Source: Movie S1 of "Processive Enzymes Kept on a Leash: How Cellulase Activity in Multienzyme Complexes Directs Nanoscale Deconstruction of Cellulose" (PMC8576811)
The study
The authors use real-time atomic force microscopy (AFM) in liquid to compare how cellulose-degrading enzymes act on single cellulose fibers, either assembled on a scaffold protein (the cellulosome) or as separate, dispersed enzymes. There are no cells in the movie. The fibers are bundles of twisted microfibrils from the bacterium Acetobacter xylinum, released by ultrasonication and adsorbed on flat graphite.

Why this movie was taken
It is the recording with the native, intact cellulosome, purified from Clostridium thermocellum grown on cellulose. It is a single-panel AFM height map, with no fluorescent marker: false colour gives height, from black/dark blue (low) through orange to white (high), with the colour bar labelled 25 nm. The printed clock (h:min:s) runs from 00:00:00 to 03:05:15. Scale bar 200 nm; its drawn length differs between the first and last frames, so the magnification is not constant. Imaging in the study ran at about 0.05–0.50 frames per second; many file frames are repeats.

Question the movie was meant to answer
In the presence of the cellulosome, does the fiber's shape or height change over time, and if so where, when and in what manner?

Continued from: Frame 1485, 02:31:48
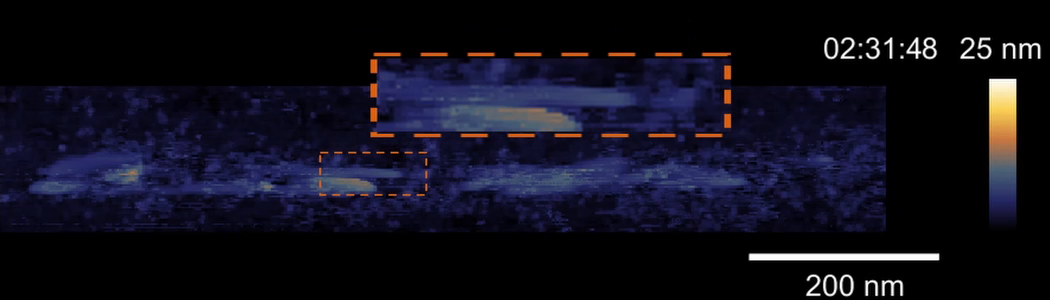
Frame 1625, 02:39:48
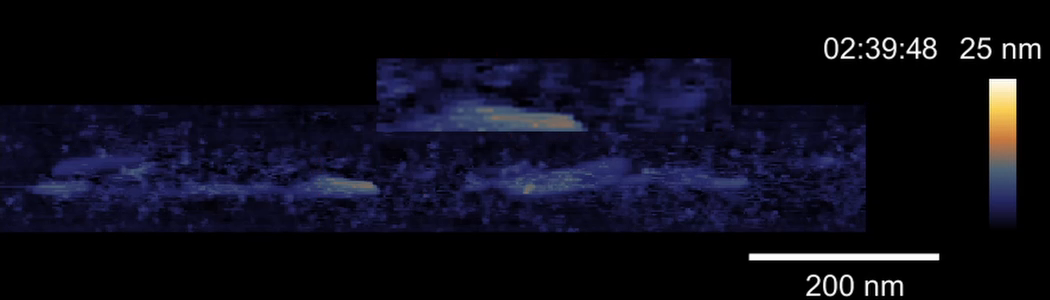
The arm's lower prong is destroyed in a burst, while its tall neighbour, only nanometres away, keeps its blunt end and most of its height. The prong is intact at 02:32:36 and slightly lower but continuous at 02:33:24. By 02:34:12 it is broken, with a lump at its base and only scattered low material farther out, and by 02:35:00 a lump about 14 nm tall stands there. This is probably a cellulosome cutting and stripping the thin, exposed bundle, although the microfibril could also have detached and crumpled into the lump, perhaps pushed by the tip. The lump shifts back toward the arm at 02:36:36 and is gone by 02:38:12, leaving nearly bare graphite. A free end that survives for an hour can therefore still go within about two minutes once attack begins.

The long-lived lump beside the free-end gap also sinks, from about 10 nm at 02:31:48 to 6 nm by 02:36:36: a complex probably left, or a loosened cellulose end was removed. Across the main gap, a small bump appears on the remaining cellulose by 02:38:12 and stays, without visible loss yet.

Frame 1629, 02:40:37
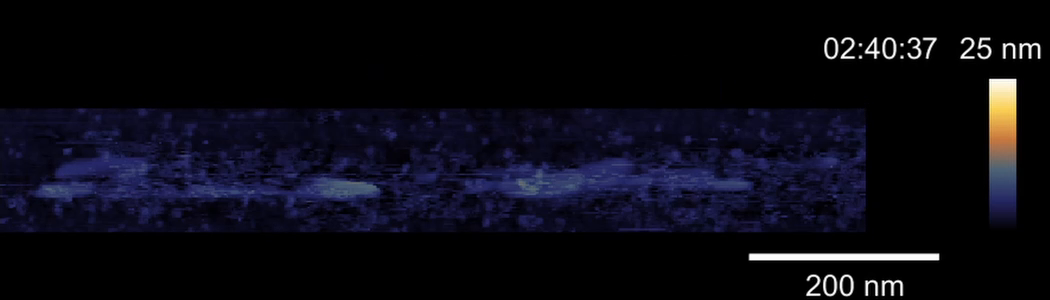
The tall strand at the arm's cut end, which outlasted its neighbouring prong, does not clearly change in these 49 s. Its crest reads about 1-1.5 nm lower, near 9.5-10 instead of 11 nm, but cellulose elsewhere, including the edge across the gap, also dips by about a nanometre in the same scan. Its blunt end stays put and its length holds near 60 nm. One noisy scan cannot separate chain removal from height error, so the strand still looks resistant, probably because its chains are packed tightly.

Across the main gap, the bump on the remaining cellulose changes from a compact knob at the lower margin into a broader, irregular patch with two or more raised parts. This fits a flexible cellulosome spreading its enzyme-bearing arms while staying anchored, but fraying microfibrils or a second complex could look similar. The cellulose beneath remains continuous, with no new cut.

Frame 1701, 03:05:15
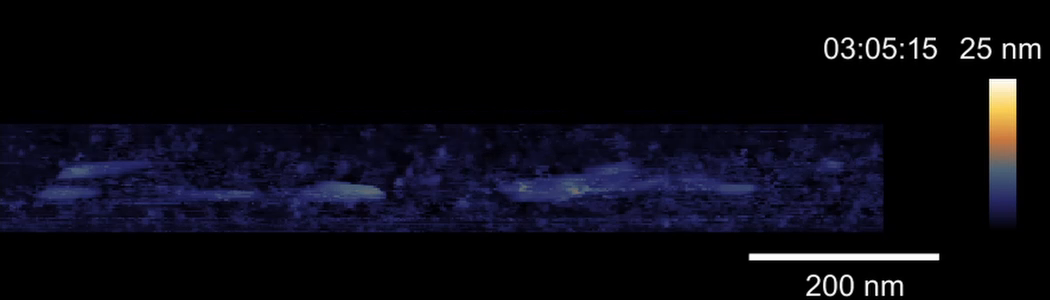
Degradation has slowed to a near-standstill on the most resistant fragments, while thin connections between them continue to wear away. The tall strand at the arm's cut end still has its blunt end and a length of roughly 60-70 nm at 03:05:15, and its crest slips only from about 11 to 10 nm over 25 min. Its chains are probably packed too tightly for enzymes to grip easily.

The low strip behind that strand becomes interrupted beside it: cellulose 5-6 nm high there drops to about 3.5 nm, on and off at first and almost continuously from about 02:55. Noise may hide fine links, but this fits removal of exposed chains.

Across the main gap, the lumps vanish by 02:43:01, and similar ones appear around 02:59:35 and at 03:05:15, as expected of cellulosomes leaving and rebinding, or of fraying microfibrils. The cellulose beneath remains continuous. In bulk work with the same enzyme and bacterial cellulose, slowing was traced to a growing share of cellulosomes stuck in unproductive binding (PMC13010264); that could add to the resistance here but cannot be seen.

After three hours, the once continuous fiber survives as separate low fragments, shaped by local cuts and bursts of loss rather than uniform thinning.

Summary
The cellulosome is a scaffold protein that binds cellulose and holds complementary endo- and exoglucanases together, so neighbouring chains can be cut and stripped at one site. The target, a twisted crystalline bundle, exposes only its surface chains and chain ends.

In the first half hour, small particles, probably cellulosomes, came and went on the fiber with no lasting loss. The outer slope of the oblique ridge then sank by about 5 nm between 00:31 and 00:40, beginning where a bump had lodged. The thick twist began splitting lengthwise at about 00:44, and a crosswise cut opened by 00:53-00:54. Cellulose beside the cut came down, and a severed remnant lifted at 01:10 and shifted by 01:12. By 01:29 the twist was reduced to a tall block roughly 100 nm long. The block was severed from the arm by 01:40, halved in length by 01:50:44 and was a low strip by 02:10. The neighbouring bundle lost its crest by 01:54:44, and the remnant wasted away by 01:58. The arm then thinned from the middle, and one prong vanished at 02:34-02:38. By 03:05:15 only separate, low fragments remained.

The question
Yes: both shape and height change. A continuous fiber, locally at or above the 25 nm ceiling (00:00:00), becomes fragments mostly well below half the height scale (03:05:15). Loss begins locally, on the ridge slope (00:35:43-00:40:04), in the twist and at the bundle-ridge junction (00:54:28). It spreads through splitting, further cuts and layer removal, leaving a tall block among low cellulose (01:33:53). That block has collapsed by 02:10. Long pauses separate rapid losses, while the flat sheet thins more gradually. In the study's companion recording with dispersed fungal cellulases, by contrast, the fiber keeps an unbroken outline for over an hour while its tall strand thins and shortens.

The movie answers where, when and how clearly at the fiber scale, but only partly at the molecular scale. Lumps cannot be identified from height, losses above 25 nm are hidden, minutes pass between many frames, and no enzyme-free control is shown, so tip damage and strain release remain possible contributors.

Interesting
1. Loss comes in bursts. The block kept its length for long periods, then lost nearly half in about four minutes (01:47-01:51), and the remnant, stable for about 40 min, disappeared in four (01:54-01:58). Opening an attack site may be the slow step. I am fairly sure of the timing, less of the cause. Compare cellulosomes with and without active endoglucanases, using enzyme-free scans at the same tip force.

2. The first crosswise cut fell where the bundle bent into the ridge, and the block later separated at a sloping joint. Bends and twists may expose disordered chains or store strain. Confidence is moderate, as this is one fiber. Map curvature before adding enzyme and test whether cuts cluster there across many fibers.

3. Many lumps left no lasting loss, one of them after about 15 min near the free end. Others coincided with it: on the ridge slope (00:31-00:36), on the twist's shoulder, which fell by about a quarter to a third as a lump moved 80-90 nm away (01:22-01:29), and on a tapered tip (02:27). Binding may often be unproductive, as bulk work with this cellulosome on bacterial cellulose also suggests (PMC13010264). Confidence is low: separate complexes or peeling microfibrils fit too. Combine faster AFM with fluorescently tagged scaffolds and catalytically inactive complexes.

